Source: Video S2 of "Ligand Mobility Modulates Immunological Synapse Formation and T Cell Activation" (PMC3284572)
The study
The authors make glass-supported lipid bilayers from different DMPC/DPPC mixtures, so that an attached stimulatory ligand diffuses more or less freely. They place T cells on these surfaces and examine signalling proteins, actin and activation.

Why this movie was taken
It is one of a set of live recordings of GFP-tagged signalling proteins on bilayers of different ligand mobility; this one is the fluid-membrane condition (a low mobility counterpart is a separate video). A human Jurkat T cell transiently expressing ZAP70-GFP contacts a bilayer carrying the anti-CD3 antibody OKT3, which engages the T cell receptor complex. ZAP70 is a tyrosine kinase that acts just downstream of the receptor. Single greyscale panel: bright is ZAP70-GFP, imaged by TIRF (60x, 37°C), so only signal close to the bilayer is seen. Video length is given as 90 s; with 90 frames this suggests about 1 s per frame, but the methods state 0.1 s acquisition, so the interval is unsure. No scale bar or clock.

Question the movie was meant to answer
How is ZAP70-GFP distributed where the cell contacts a fluid bilayer, and does this change over time?

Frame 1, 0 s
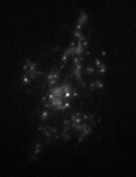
The Jurkat T cell is reading an OKT3-coated bilayer through its T cell receptors. In T cells generally, OKT3 binds the CD3 chains, Lck phosphorylates their ITAMs, and cytosolic ZAP70 docks on the paired phosphotyrosines through its tandem SH2 domains; once activated, it phosphorylates LAT and SLP-76, leading to calcium entry and actin remodelling. Each ZAP70-GFP cluster near the membrane therefore probably marks triggered receptors, though GFP alone reports location, not kinase activity. On a fluid bilayer, ligand-bound receptors can be dragged together, typically by centripetal actin flow, so the experiment asks whether ZAP70 stays in scattered microclusters or gathers and disperses over time.

The cell is already engaged when recording starts: ZAP70 sits in many discrete puncta of unequal brightness, some isolated, others set in diffuse patches. The largest patch, near the middle of the contact, is a broken ring with a few very bright puncta on its edge, while narrow tracts reach toward opposite ends. The dark gaps suggest that the membrane touches the bilayer only in places, since TIRF misses lifted membrane, or that ZAP70 is simply not recruited there. No single compact central cluster has formed, and one frame cannot say whether these puncta are converging or how long contact has lasted.

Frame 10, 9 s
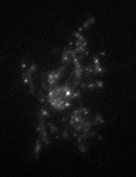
The T cell is adding ZAP70-GFP to its contact while most of its brightest clusters stay almost in place. The lit contact grows by about a third and its total signal by about a fifth within 9 s, although the long-standing flank punctum does not brighten, so this is a local gain rather than brighter imaging. Membrane settling within TIRF range, fresh ZAP70 recruitment, or both would explain it. The two strong puncta beside the central patch and that flank punctum hold their positions, as expected if each is an anchored group of triggered receptors; activated ZAP70 is released from receptors (PMC7949058), so a stable punctum need not contain the same kinases throughout. Next to the flank punctum, a second, initially faint spot begins to brighten.

The broken central ring fills within the first few seconds into a rounded, mottled patch, and the patch below it also becomes rounder. At the periphery, one tract tip bends, another becomes more continuous, and a faint lobe extends at the lower edge, probably as actin-driven membrane settles onto or lifts off the bilayer. On the opposite flank a few puncta already creep inward, by up to about 4% of the contact's width, while the central punctum and the flank punctum hardly shift. This is at most a hint of centripetal transport.

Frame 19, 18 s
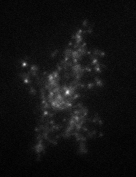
The T cell is joining its separate contact patches into a more continuous ZAP70-bearing contact while its strongest clusters stay anchored. The rounded central patch gradually loses its upper boundary and merges with the patch above it, and faint ZAP70-GFP fills in along its flank and between the tracts above. Membrane probably settles here within TIRF range, perhaps carrying ZAP70 already bound to receptors, though fresh recruitment could add to the signal. Elsewhere the cell gives up contact: the long upper tract's tip bends, then fades, and the diffuse strip beside the two isolated flank puncta breaks up.

Individual clusters diverge. One of those flank puncta brightens by about 14 s and stays bright, consistent with local ZAP70 accumulation or closer apposition, whereas the punctum at the central patch's lower edge dims. On the opposite flank, a few puncta creep slightly inward. That hints at centripetal transport, but the shift is too small to separate from membrane movement, and no compact central cluster forms.

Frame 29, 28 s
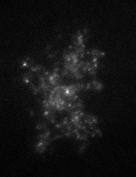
The T cell keeps remodelling its contact around anchored ZAP70 clusters, and some of the joining is reversible. The brightest central punctum and the isolated flank puncta barely move. By 25-28 s the central patch has regained a rounded upper border, now arching over that bright punctum, so the earlier merger with the patch above was only temporary. Such fast outlining without cluster movement fits membrane rising and settling within TIRF range better than transport of receptor-bound ZAP70, though rapid ZAP70 exchange remains possible.

The cell also draws in its extremities: the upper tract shortens and one lower process fades. A faint lobe beside the upper tract appears by 20 s and is almost gone by 28 s, probably a brief membrane touch. Meanwhile, ZAP70-GFP fills the upper patch and bridges the centre to one flank. Two puncta on that flank draw closer together, perhaps pulled by actin, but the clusters as a whole do not converge on the centre.

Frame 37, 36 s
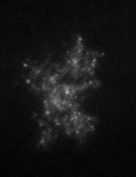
The T cell is now drawing its contact inward from several sides, the clearest sign so far of centripetal movement. The isolated puncta on one flank shift slightly toward the middle while those opposite shift back toward them, so stage drift cannot explain it. The lower process retracts with its bright tip, the lower patch pulls in its outer edge, and the upper tract loses its faint end. A punctum on the side tract creeps inward as that tract becomes a continuous strand to the central patch. Actin flow or contraction probably pulls on receptor-bound ZAP70 here, as actin flow does to receptor clusters in other Jurkat cells on mobile anti-CD3 (PMC2912367), although retracting membrane could simply carry the clusters along.

The central punctum stays put but dims and elongates, and the outer flank punctum loses roughly a third of its brightness. The contact's total ZAP70-GFP does not fall meanwhile, so local ZAP70 loss or membrane lifting is more likely than bleaching alone. Faint ZAP70-GFP also bridges the upper patch to the neighbouring flank cluster. The contact is tightening, but its clusters remain separate and have not fused into a central one.

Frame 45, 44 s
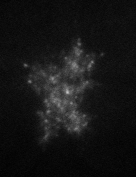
The T cell is pulling its contact inward more strongly, and ZAP70 clusters now travel with it. Puncta along the outer edge of the lower patch shift toward the middle as the patch compacts. A punctum beside the lower process and those on the side strand also move in, and the bright cluster of the upper patch slides toward the centre. The central punctum holds still and looks compact again, so this is convergence rather than drift. Retrograde actin flow or contraction probably drags receptor-bound ZAP70, a pull that mobile OKT3 would allow, though shrinking membrane could carry the clusters too. The two isolated flank puncta lag, so coupling or anchorage probably varies between clusters.

The central patch meanwhile loses its rounded border, and faint ZAP70-GFP joins it to the patches above and below, suggesting closer apposition or recruitment there. The clusters remain separate and the centre does not brighten, so no central accumulation has formed.

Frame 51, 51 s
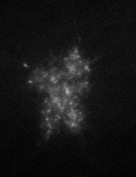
The T cell keeps contracting its contact, and thin strands left outside the retreating edge suggest that the membrane itself is withdrawing. The upper tract shortens steadily and the lower process draws in, each leaving a faint filament of ZAP70-GFP beyond it. A third filament replaces the small outlying punctum beside the upper patch. These are probably retraction fibres, membrane tethers still held near the bilayer, which strengthens the view that shrinking membrane carries at least some clusters inward. Actin contraction probably drives it.

ZAP70 clusters at the edge move with the withdrawal: the bright pair flanking the upper patch slides inward and compacts, and puncta on the outer side of the lower patch shift toward the middle as that patch narrows. The two isolated flank puncta hardly move for now. Diffuse signal pulls away from the outer one, suggesting that it is held on the bilayer, while the inner one still sits at the edge of the contact, so its stillness alone does not show firm anchorage. The central punctum also holds its position, extending slightly upward late in the interval. ZAP70 is packed into a smaller area but still sits in separate clusters.

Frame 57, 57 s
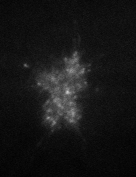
The T cell keeps withdrawing its contact edge, and one flank cluster that had stayed still now lets go and travels with it. The inner of the two isolated flank puncta slides inward abruptly, fastest over the first few frames and slower afterwards, with its brightness fluctuating but not lost, as the neighbouring membrane retreats. Its outer partner stays put, stranded outside the main contact. Probably the inner cluster is coupled to actin or to the retracting membrane and some local attachment gave way, while the outer sits on a remnant tethered to the bilayer.

The same split appears beside the upper patch, where the bright pair breaks up: the brighter part moves inward and small fainter puncta remain at the edge. Both lower lobes shorten, and filaments now extend beyond each of them and the upper tract, supporting the retraction-fibre reading.

The central punctum holds still and becomes compact again. No peripheral cluster reaches it, so contraction crowds ZAP70 without yet gathering it into one central cluster.

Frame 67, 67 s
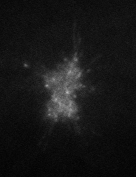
The T cell keeps contracting its contact into a narrower, more continuous body, and its ZAP70 clusters become harder to tell apart. The two lower lobes shorten and the gap between them largely fills, while distinct puncta there give way to a finely mottled signal. Crowding beyond optical resolution probably explains much of this, though ZAP70 leaving clusters for a diffuse pool, or closer membrane apposition, could look the same.

The flank clusters again separate by coupling. The bright one at the edge nearest the stranded outer punctum moves steadily inward, stays compact and brightens, so it is not dissolving as it travels; a faint outlier opposite also creeps in. The outer punctum and small puncta beside the upper patch barely move as the edge retreats past them, so they probably sit on tethered membrane remnants. Fine filaments now radiate from several sides, further supporting retraction fibres.

The central punctum holds its place; it slips back from its brief brightening within the first few seconds and then stays level. Even strong contraction has therefore not built one dominant central cluster.

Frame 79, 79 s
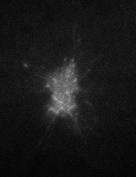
The T cell continues to shrink its contact, but unevenly: the upper tip, the lower edge and the flank opposite the stranded punctum retreat, while the stranded punctum's side moves least. Puncta on the retreating flank travel inward with the edge and are partly absorbed into the main contact, and those in the lower lobes move up as the lobes shorten. The cluster nearest the stranded punctum, which moved steadily inward before, now nearly stalls and dims late, so its pull has probably weakened or the membrane there is held. Retraction fibres lengthen relative to the contact as its lower edge withdraws, and a faint new strand appears beyond the retreating flank.

The central punctum stays in place but stands out less. It loses under a tenth of its own brightness while the ZAP70-GFP around it brightens by about a tenth, so crowding accounts for at least as much of its blending as any ZAP70 leaving it. Contraction is therefore packing ZAP70 into a fine, nearly continuous mottle, still without a dominant central cluster.

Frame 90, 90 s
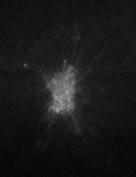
The T cell's contraction is slowing, and its ZAP70 settles into a compact, finely mottled contact. The upper tip still withdraws most and the flank opposite the stranded punctum straightens, while the other edges shift only slightly. As the tip retreats, a small punctum beside it stays behind on a short stalk, and the outer punctum also holds its place. Both fit clusters held on tethered membrane, and the persisting retraction fibres agree.

Within the contact, the central punctum keeps its brightness but blends further into the mottle because the ZAP70-GFP around it keeps brightening. The edge cluster nearest the stranded punctum dims slightly in the first few seconds, then holds its brightness and barely moves, remaining visible almost to the end. Packing of ZAP70 into a smaller area therefore explains much of the blending, though exchange with a broader pool and crowding below resolution remain possible.

Over the recording, ZAP70 thus goes from scattered clusters in separate patches to one dense contact without a dominant central cluster. This movie alone cannot show that ligand mobility caused the change.

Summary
A Jurkat T cell engages bilayer-bound OKT3. In T cells generally, triggered receptors are phosphorylated by Lck and recruit ZAP70, so ZAP70-GFP puncta probably mark signalling receptor clusters, although GFP does not report kinase activity. At 0 s ZAP70 sits in scattered puncta and separate patches. Until about 28 s the cell fills in and links these patches, partly reversibly, while its brightest clusters hardly move: the lit contact grows by about three quarters and total ZAP70-GFP by about half, probably as membrane settles within TIRF range and ZAP70 is recruited. From about 28-36 s the contact edge draws inward from several sides, and by 44 s many peripheral clusters travel with it. From the later 40s the retreating edge leaves thin strands, probably retraction fibres. From about 51 s one flank cluster abruptly moves inward while its outer partner stays stranded. By 67 s the contact is narrow and finely mottled, and by 90 s it covers about half its largest area and its contraction has slowed. Actin contraction probably drives this, but actin was not imaged. Times assume 1 s per frame.

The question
ZAP70-GFP begins as discrete clusters in several patches (0 s), becomes joined but still punctate (28 s), moves inward as the contact shrinks (44 s), and ends as a dense, finely mottled contact with few distinct clusters (67 and 90 s). The middle of the contact becomes nearly twice as bright, but no single dominant cluster forms there; the bright central punctum dims modestly and is mostly overtaken by its surroundings. Total signal falls only about a tenth after its peak, so bleaching alone does not explain the change. The movie answers clearly that the distribution changes. It only partly answers how: receptor-cluster transport, membrane withdrawal, membrane height and ZAP70 exchange are not separated. In the companion low-mobility movie of ZAP70-GFP, one Jurkat cell keeps its contact size and its tracked puncta barely move over 90 s, which fits a role for mobility; but a Jurkat cell with SLP76-GFP on a fluid bilayer draws some clusters inward without shrinking its contact. With one cell per movie, contraction cannot be assigned to ligand mobility.

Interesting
First, neighbouring clusters respond differently to the same retraction: between about 51 and 67 s one flank cluster moves in while the other stays outside through 90 s. The difference is clear, but its cause is a guess: actin coupling versus tethered membrane. In other Jurkat cells on mobile anti-CD3, actin retrograde flow drives receptor clusters inward (PMC2912367). Imaging ZAP70 with F-actin and a membrane dye, with and without latrunculin, would test this.

Second, the cell first fills in its contact and then shrinks it, leaving probable retraction fibres (67, 90 s). I am confident about both phases, less so about their cause. Fluid ligand may resist contraction too weakly to hold the edge; a mouse T cell blast on a fluid bilayer in the same study also shrinks its ZAP70 contact, but the fluid SLP76 cell does not. Interference reflection imaging, myosin inhibition and added ICAM-1 could show whether adhesion or contractility sets this.

Third, bright clusters lose prominence as the contact becomes a mottle (67-90 s), largely because the signal around them rises. Crowding probably explains much of it; ZAP70 may also exchange into a broader pool, since activated ZAP70 is released from receptors (PMC7949058). Labelled OKT3, FRAP and single-molecule tracking would show whether ZAP70 leaves receptors or whole clusters break up.

